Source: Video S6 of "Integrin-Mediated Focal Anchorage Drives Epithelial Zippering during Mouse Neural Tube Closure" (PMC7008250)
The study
The authors examine how the neural folds fuse progressively along the mouse spine ("zippering"), and test the role of integrin β1 in the surface ectoderm and neuroepithelium using conditional knockouts, staining, mechanical tests and live imaging.

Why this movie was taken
It is an additional example among five wild-type E9.5 embryos filmed live in whole-embryo culture, to follow surface ectoderm cells near the fusion site at the open posterior neuropore. Unrecombined mTmG reporter embryos carry membrane tdTomato, which outlines cells (shown in grey). Confocal z-stacks were taken every 7 min 30 s, re-centred by hand at each time point, then surface-subtracted to show the surface ectoderm. Top: 3D segmentation of surface ectoderm membranes. Bottom: the same with selected cells near the zippering site manually segmented and coloured; colours mark cells, not a second reporter. No clock, scale bar or orientation label is visible.

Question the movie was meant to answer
Do the shapes, positions and contacts of surface ectoderm cells near the fusion site change over time, and if so how?

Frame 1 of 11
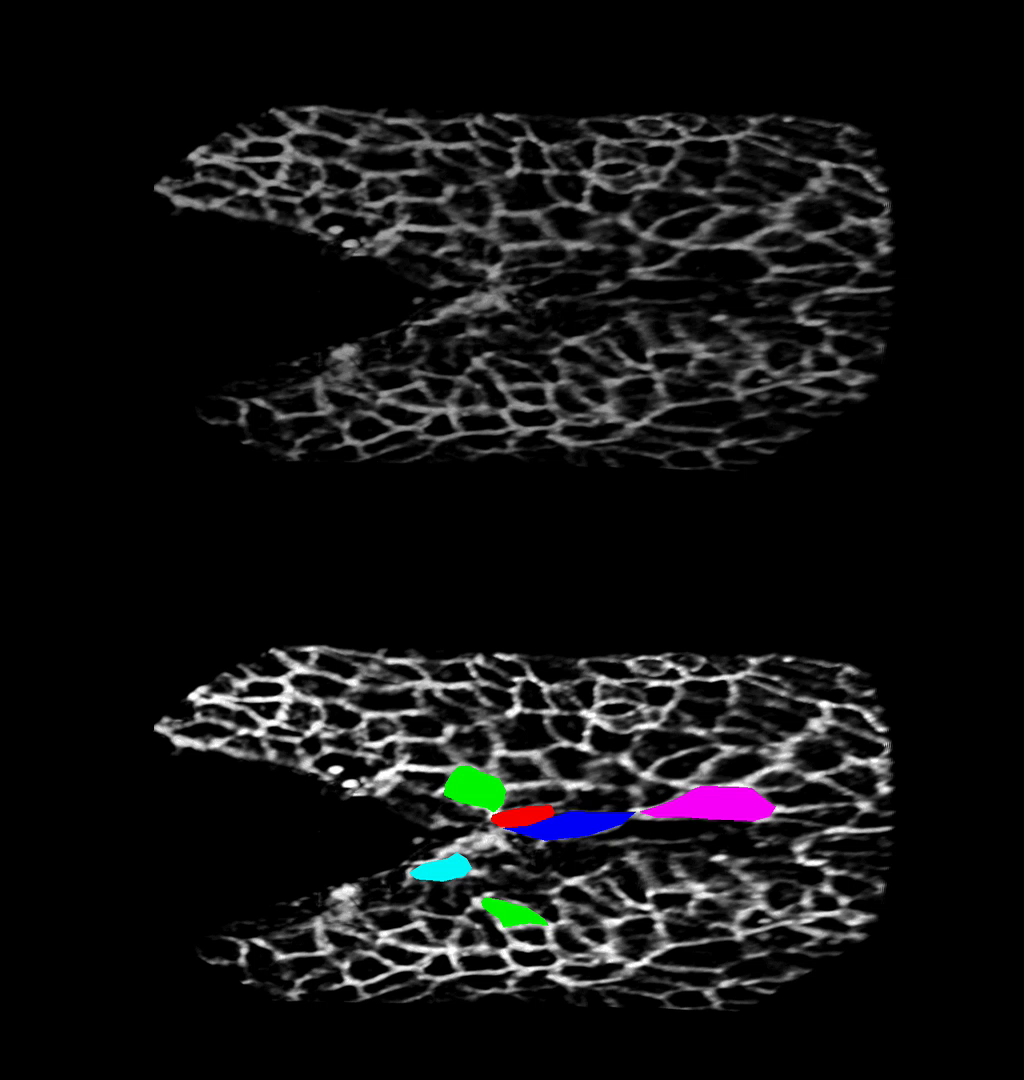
The surface ectoderm, the future epidermis, is closing over the spinal neural tube of an E9.5 mouse embryo. It covers both neural folds as a single-layered epithelium, and membrane tdTomato outlines its cells. The dark wedge is the open posterior neuropore, where this layer is absent and the subtracted view leaves out the neuroepithelium beneath. The folds meet at the zippering point, the apex of the wedge. Since spinal closure runs head to tail, the sealed tissue beyond it should be rostral.

In the mouse spine, surface ectoderm protrusions initiate contacts with cells of the opposite fold (PMC5438870), and closure advances as new contacts form caudally. Actomyosin tension and integrin-based adhesion to matrix have also been implicated. Tracking individual cells tests whether those at the fork keep their neighbours or exchange them as they join the midline.

At this moment closure is partway. Along the new midline, the marked cells behind the fork are stretched along the body axis, whereas many lateral cells are more compact polygons. A small marked cell touches the fork, and several borders converge there, perhaps a partial rosette. Other marked cells still sit on the two unfused folds. The midline elongation could look like passive stretching, but laser cuts in such embryos found no extra recoil in longer cells, which favours active shape change or rearrangement (PMC10618430). One frame cannot show which.

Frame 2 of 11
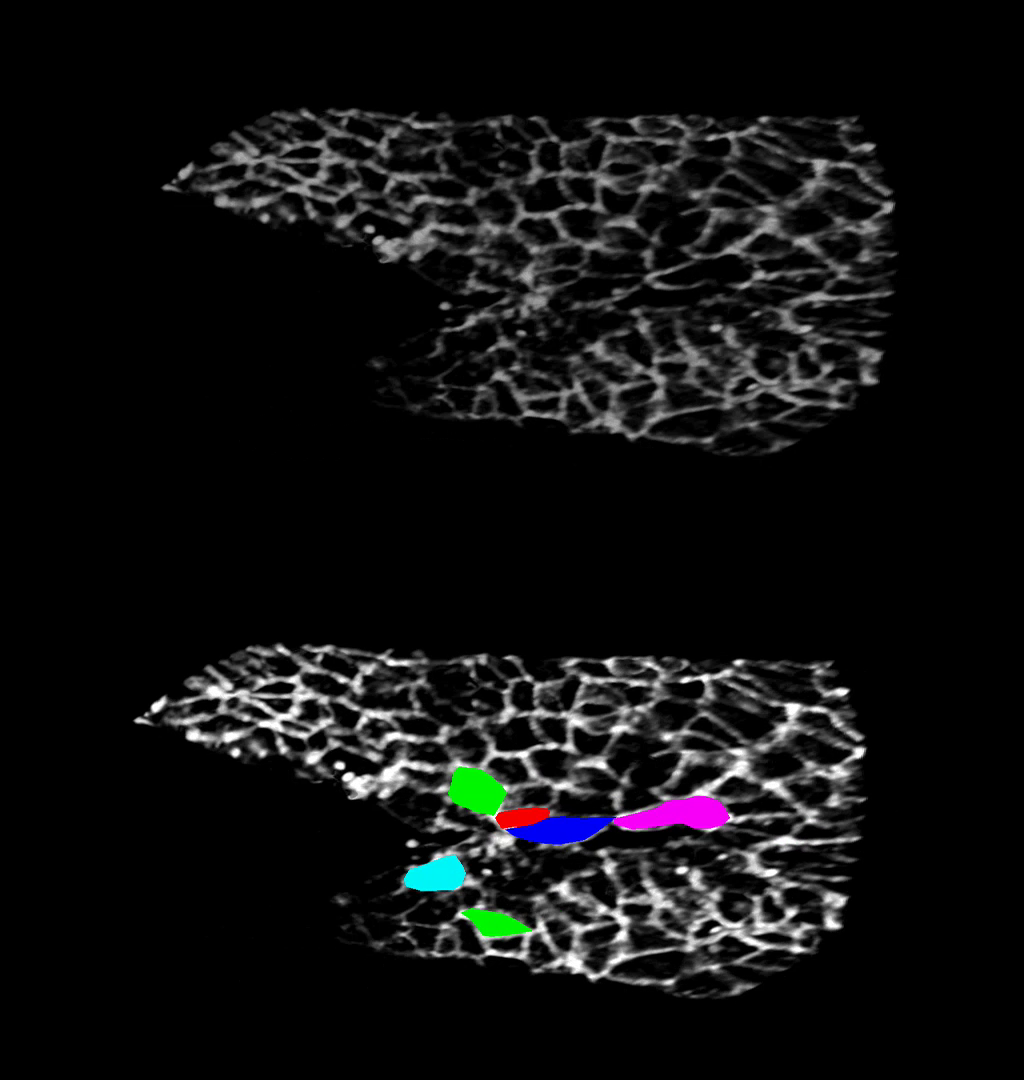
The surface ectoderm holds its neighbour relationships around the zippering point over this interval, about 7.5 minutes if each frame is one stack. The small cell at the fork still meets the corner of the marked cell on one fold and lies against the elongated midline cell, whose tip still touches the next cell rostrally. The opposite fold's marked cells have come no closer to the midline, so there is no clear zippering step yet.

Cell shape changes more than contacts. The two larger midline cells look shorter along the body axis, and the rostral one has gained a slight waist, while the marked cell at the opposite fold's edge looks broader. These cells may be relaxing or being compressed lengthwise, but the surrounding tissue also looks foreshortened and part of that fold has left the reconstructed surface, so tilt or re-segmentation could explain much of it. Membrane remains concentrated beside the fork, where borders still crowd together, consistent with the suspected rosette.

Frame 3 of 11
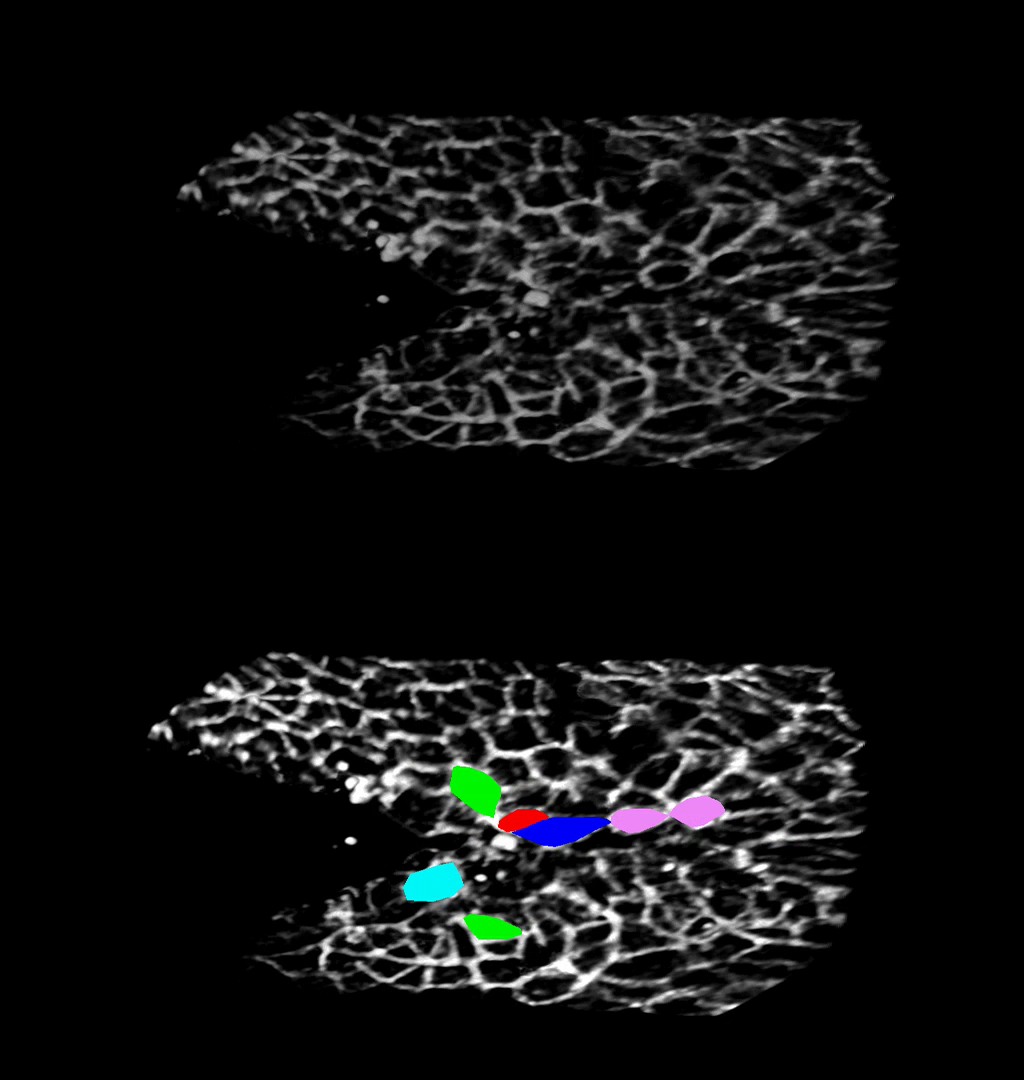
The surface ectoderm is proliferating while it closes: the rostral marked midline cell has divided. The waist noted last time was therefore probably an early cleavage furrow, rather than a sign of relaxation or compression. Membrane now separates two rounded cells that meet at a narrow contact and together span about the mother's former length, so the lighter marking probably denotes daughters. They lie end to end along the body axis, as expected if the spindle followed the mother's long axis, a common rule in stretched epithelia. Division here adds a cell along the midline without widening it, and the caudal daughter inherits contact with the neighbouring elongated cell.

At the zippering point the same cells still converge. The marked cell on one fold has narrowed, pointing a corner at the small fork cell, perhaps under tension, while the opposite fold's marked cells remain apart. The bright membrane beside the fork has condensed into a compact body, possibly cell fragments or a rounded cell. No clear zippering step has occurred.

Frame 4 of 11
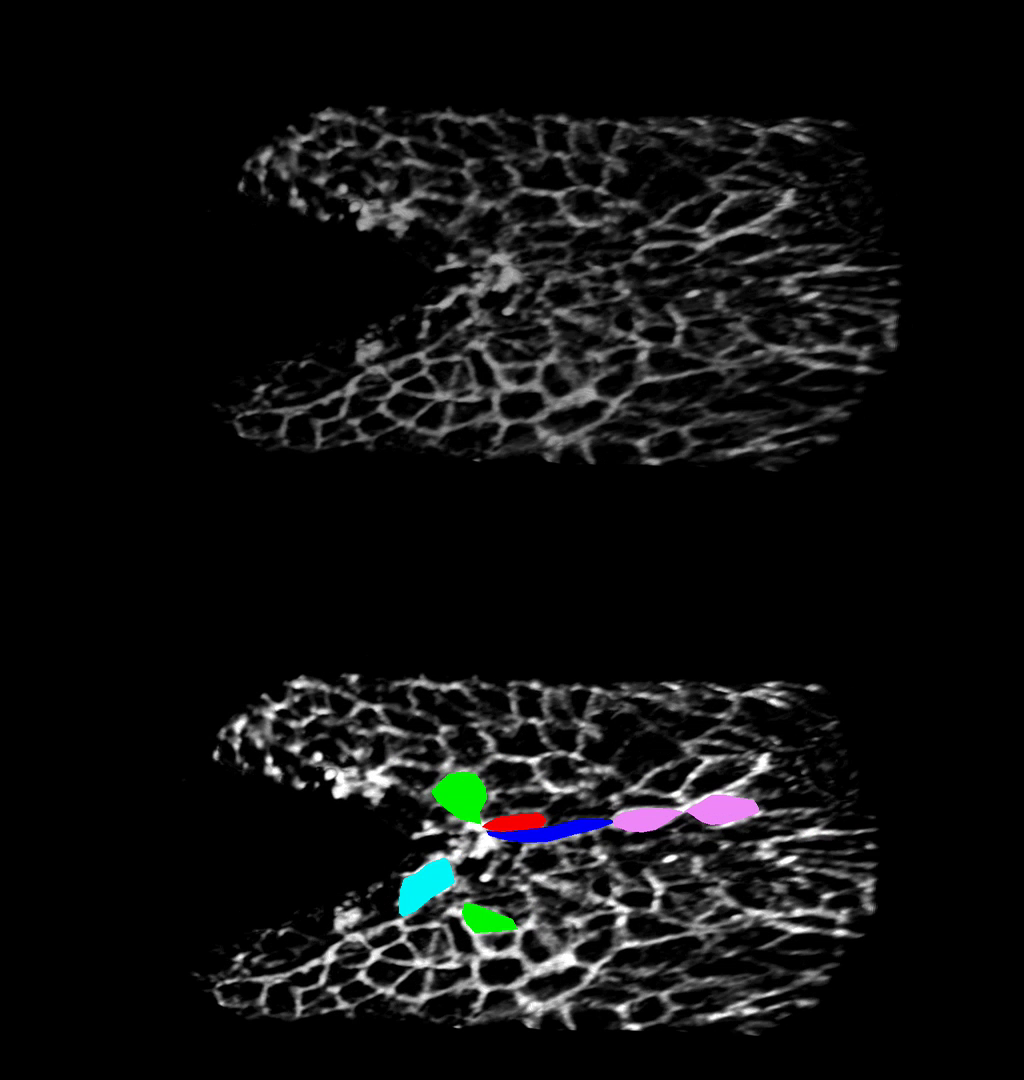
The surface ectoderm is drawing out along the body axis, most strongly at the midline, while the neural folds begin to come together. The small fork cell and its elongated neighbour have each lengthened by about a quarter and the neighbour has thinned, its caudal tip now almost reaching the fork, where it previously lay behind the small cell. The marked cell on the adjoining fold still points a corner at the same spot, strengthening the rosette reading. The apparent shortening noted in frame 2 has reversed, so it was not lasting.

Unmarked tissue on both folds has also lengthened, by roughly a tenth, so part of the change is shared by the whole sheet and may come from embryo tilt. The midline cells exceed it, which suggests a local shape change there. Elongation of midline cells need not mean they are being pulled, since laser cuts in such embryos found that cell length does not predict tension (PMC10618430).

The opposite rim cell has lengthened and swung round to slant toward the fork but remains separate. The compact bright body has become irregular membrane with strands reaching into the gap, perhaps protrusions or fragments. The two daughters are lengthening while still joined at their narrow contact, probably respreading after mitosis.

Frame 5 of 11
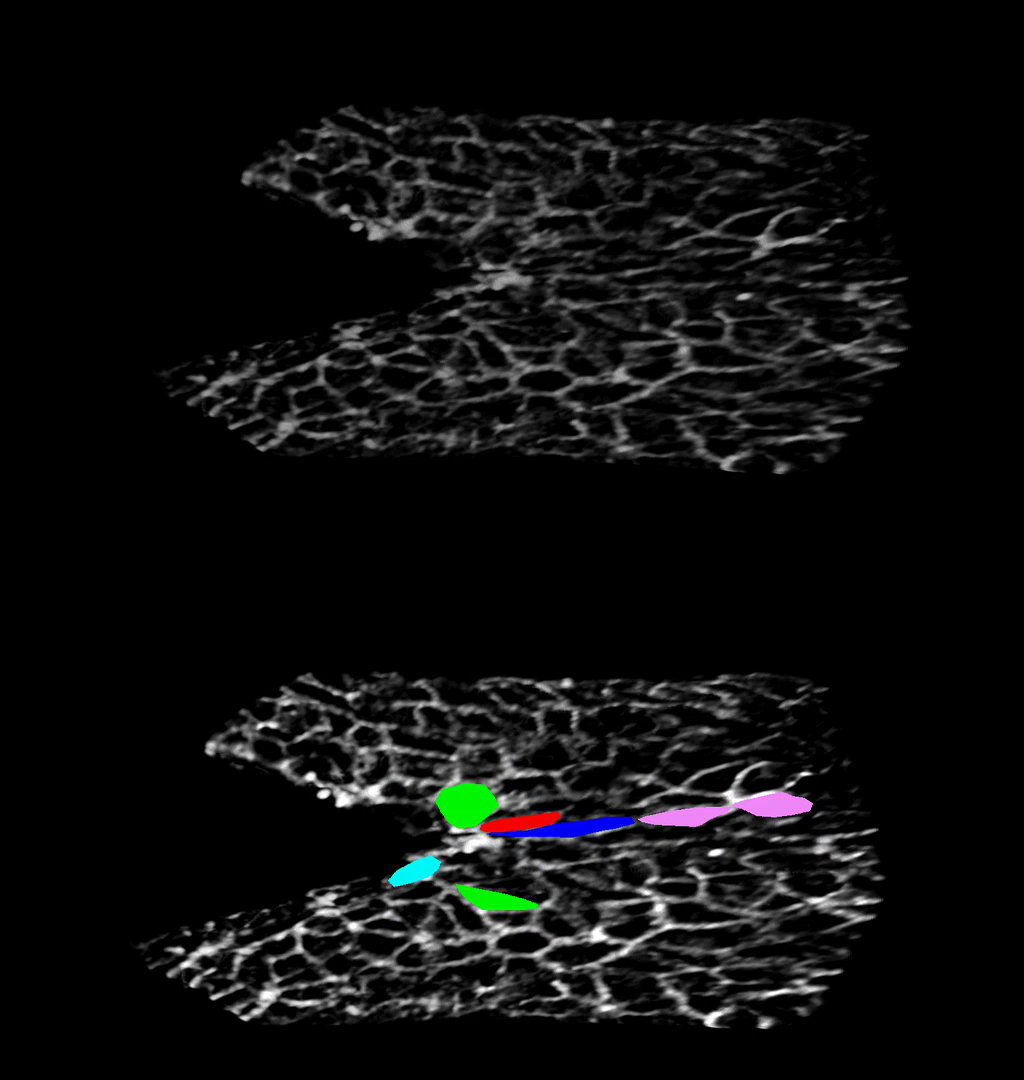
The surface ectoderm is now lengthening along the body axis across the whole sheet, while the neural folds come closer together. The small fork cell, its elongated neighbour and both daughters have all lengthened again without losing their end-to-end chain. The marked lateral cell on the opposite fold has also stretched and thinned, and unmarked cells around it have lengthened by nearly a fifth while narrowing across the axis. The strip between the marked cells of the two folds has lost about a third of its width in this interval, so the folds are probably converging, although a change in embryo tilt could contribute to both effects.

The marked cell on the adjoining fold has lost its pointed corner and rounded up, and it now meets the fork cell along a short border rather than at a point. Any pull on that corner was therefore probably transient, while the shared contact persisted and widened.

The opposite rim cell has flattened along its fold, its visible area about halved, perhaps because the fold edge has turned away from view. It is no nearer the fork cell. Membrane stays dense at the fork, and zippering past these cells has not yet occurred.

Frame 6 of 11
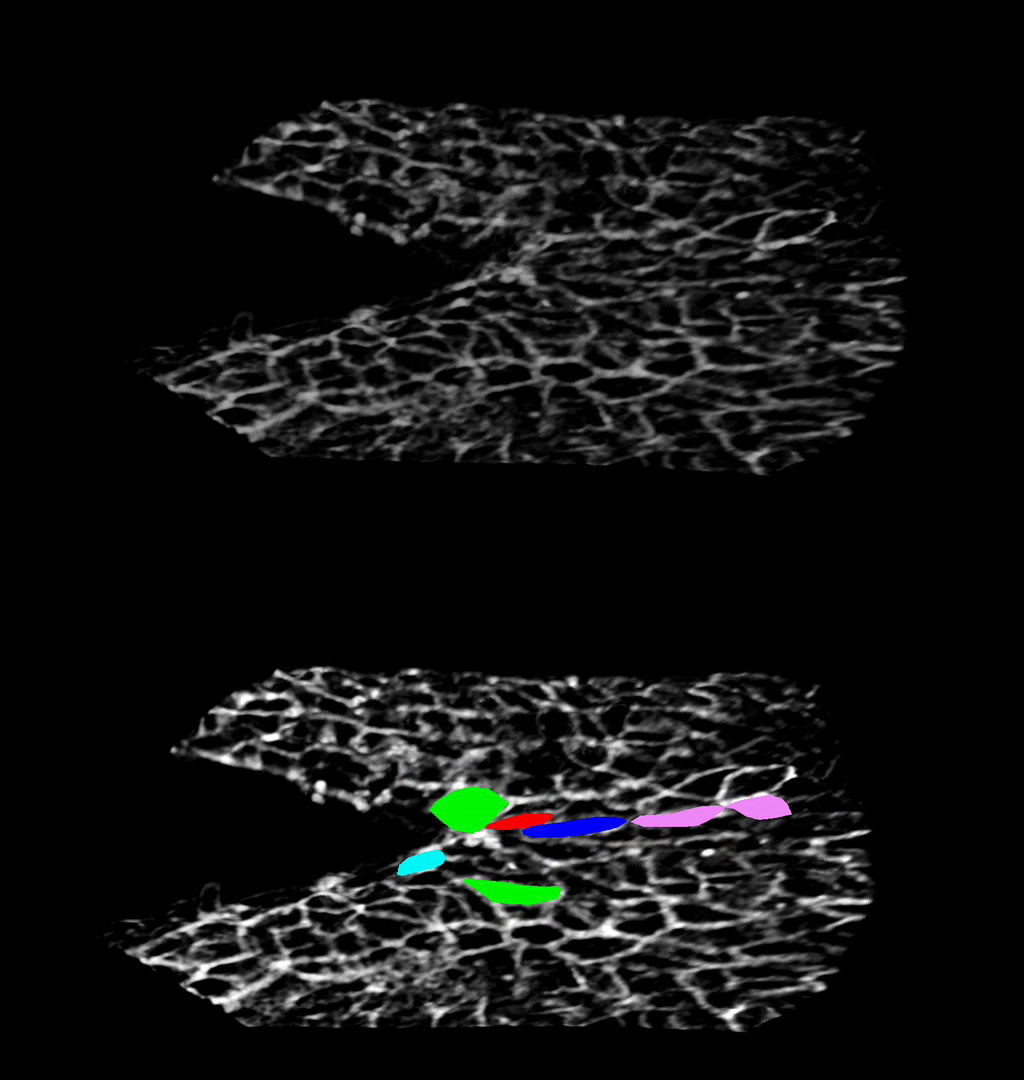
The surface ectoderm keeps its contacts at the zippering point while cells sharing that junction change length in opposite directions. The elongated midline neighbour has shortened by roughly a third, its caudal tip withdrawing from the fork to lie about halfway along the small cell, farther back than at the start. The small cell has also shortened, so the border these two share is only about half as long. The adjoining fold's marked cell has instead stretched along the body axis, as has the opposite fold's lateral cell. Surrounding tissue changed by only about a twentieth, so tilt would not produce this mixture, though a thin tip is easily mis-segmented. The neighbour's advance noted in frame 4 was therefore reversible, not a lasting step toward the fork; fluctuating contractility is one possible cause.

The small cell still touches the adjoining fold's cell, and dense membrane persists beside them, so the shared junction outlasts these shape changes. The rim cell now lies nearer the adjoining fold's cell across the gap, consistent with folds converging, but has not joined. Farther caudally, a loop of membrane rises from that fold's rim into the gap, probably a ruffle or bleb. The daughters remain end to end.

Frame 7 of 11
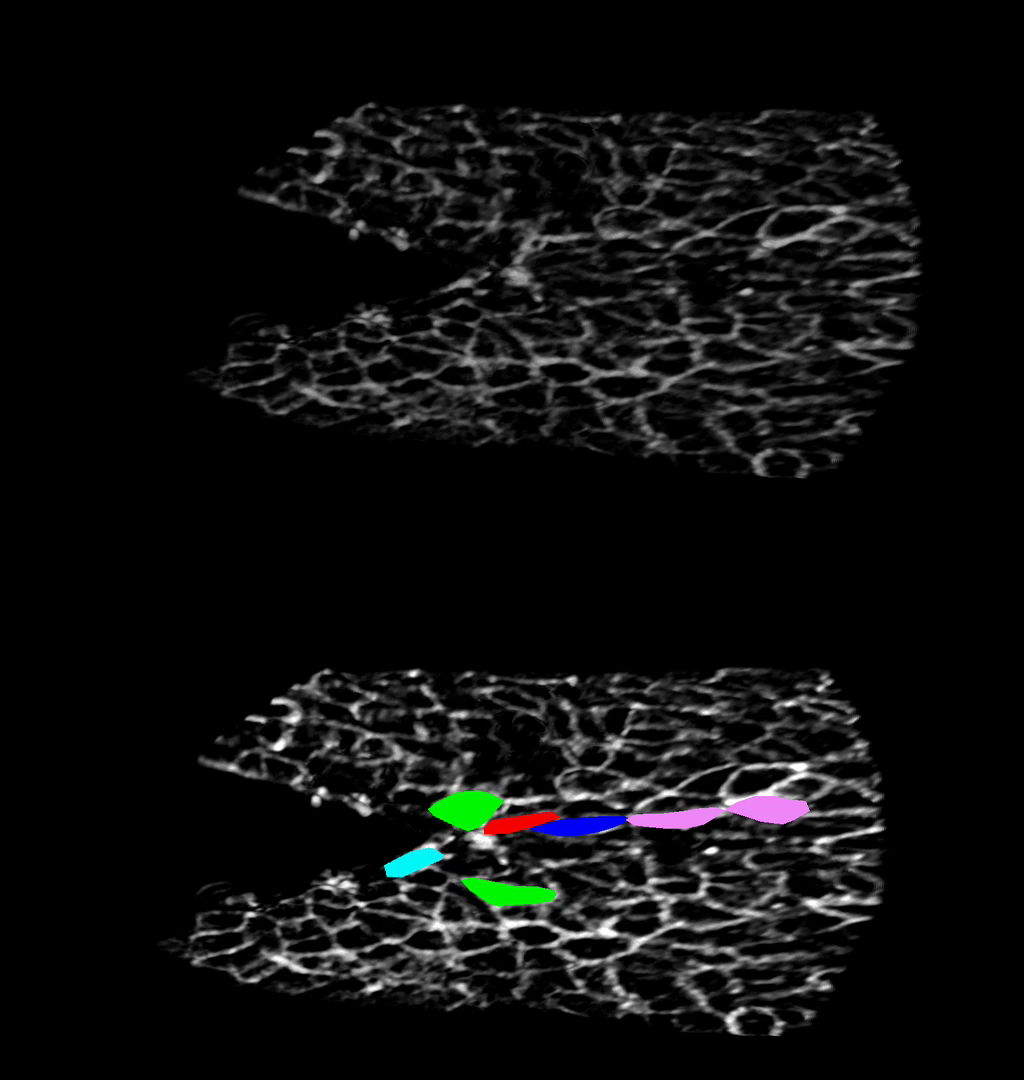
The surface ectoderm keeps the zippering point in place while the marked cells trade length along the midline. The small fork cell has lengthened and broadened, presenting a blunt caudal end to the dense membrane at the junction. Its elongated neighbour has shortened slightly again, with its caudal tip withdrawing further. The neighbour's retreat thus continues, whereas the fork cell's shortening in frame 6 has reversed, as fluctuating cell tension might produce. The adjoining fold's marked cell has changed little and still touches the fork cell, so the shared junction persists.

The rostral daughter has grown longer and fuller, probably still respreading after division, while its sister is nearly unchanged.

The opposite rim cell has extended mainly caudally along its fold, so it is not advancing onto the junction. The membrane loop caudal to it has gone, leaving faint arcs, and a nearby rim patch now looks tufted. This fits short-lived ruffling, though shifting reconstruction edges could contribute. No new contact bridges the folds.

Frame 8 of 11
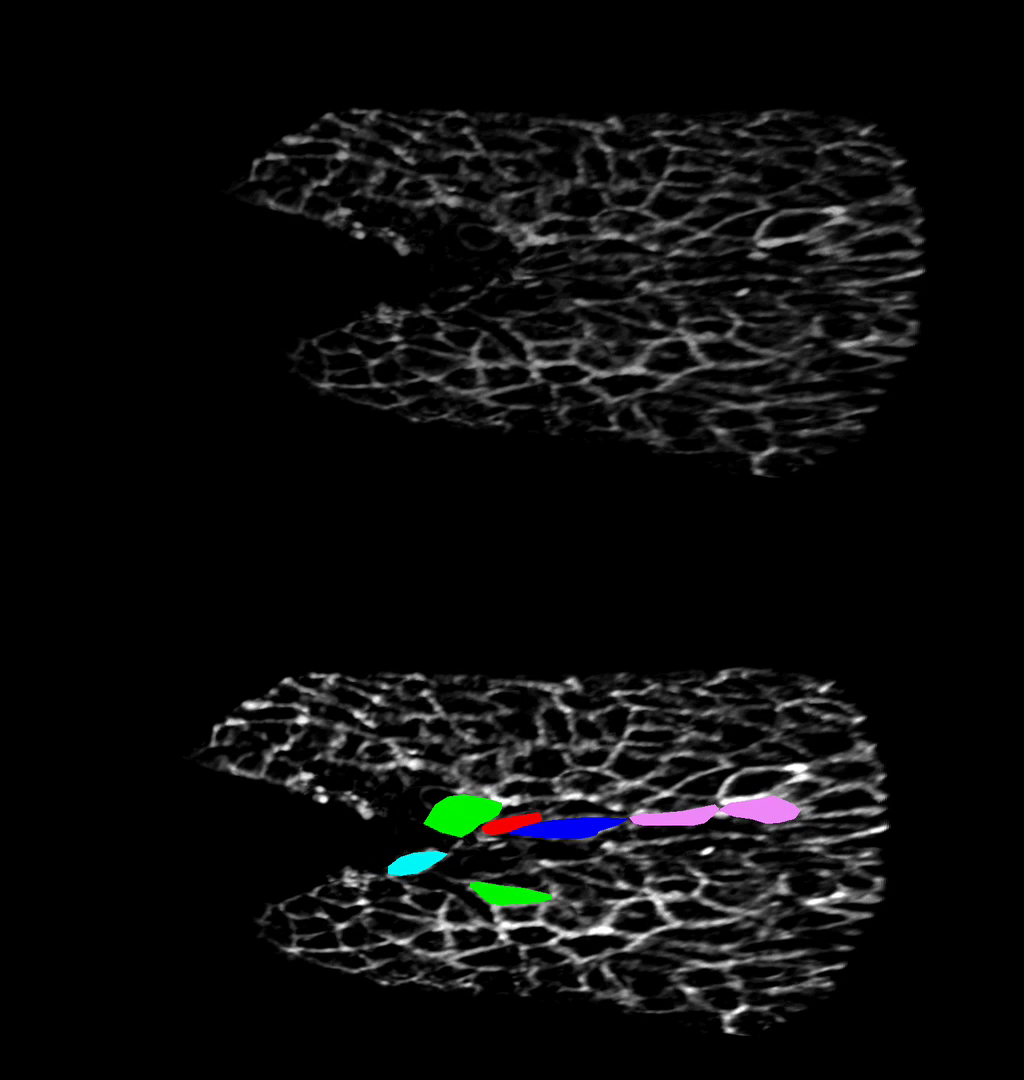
The surface ectoderm cells keep their outlined contacts at the zippering point, but the dense membrane beside it has largely gone, leaving a few fine strands. Signal there has roughly halved while nearby tissue keeps its brightness, so general dimming does not explain the loss. Ruffled membrane may have withdrawn, or a rounded or fragmented cell may have been shed or moved out of the extracted surface layer. The small fork cell still adjoins the other fold cell's outline, but one interval cannot show that their contact is independent of the dense patch.

The small cell has shortened and thinned while its elongated neighbour has lengthened by about a fifth, its caudal tip sliding back along it toward the fork. The neighbour's retreat in frames 6 and 7 was thus another reversible swing. Surrounding tissue hardly changed length, so these opposite changes look local, consistent with fluctuating tension between cells that stay attached.

The adjoining fold's cell now leans slightly caudally, and the opposite rim cell has tapered toward the fork, reducing the gap between them by about a third. They remain apart, so no zippering step is evident. The daughters stay end to end.

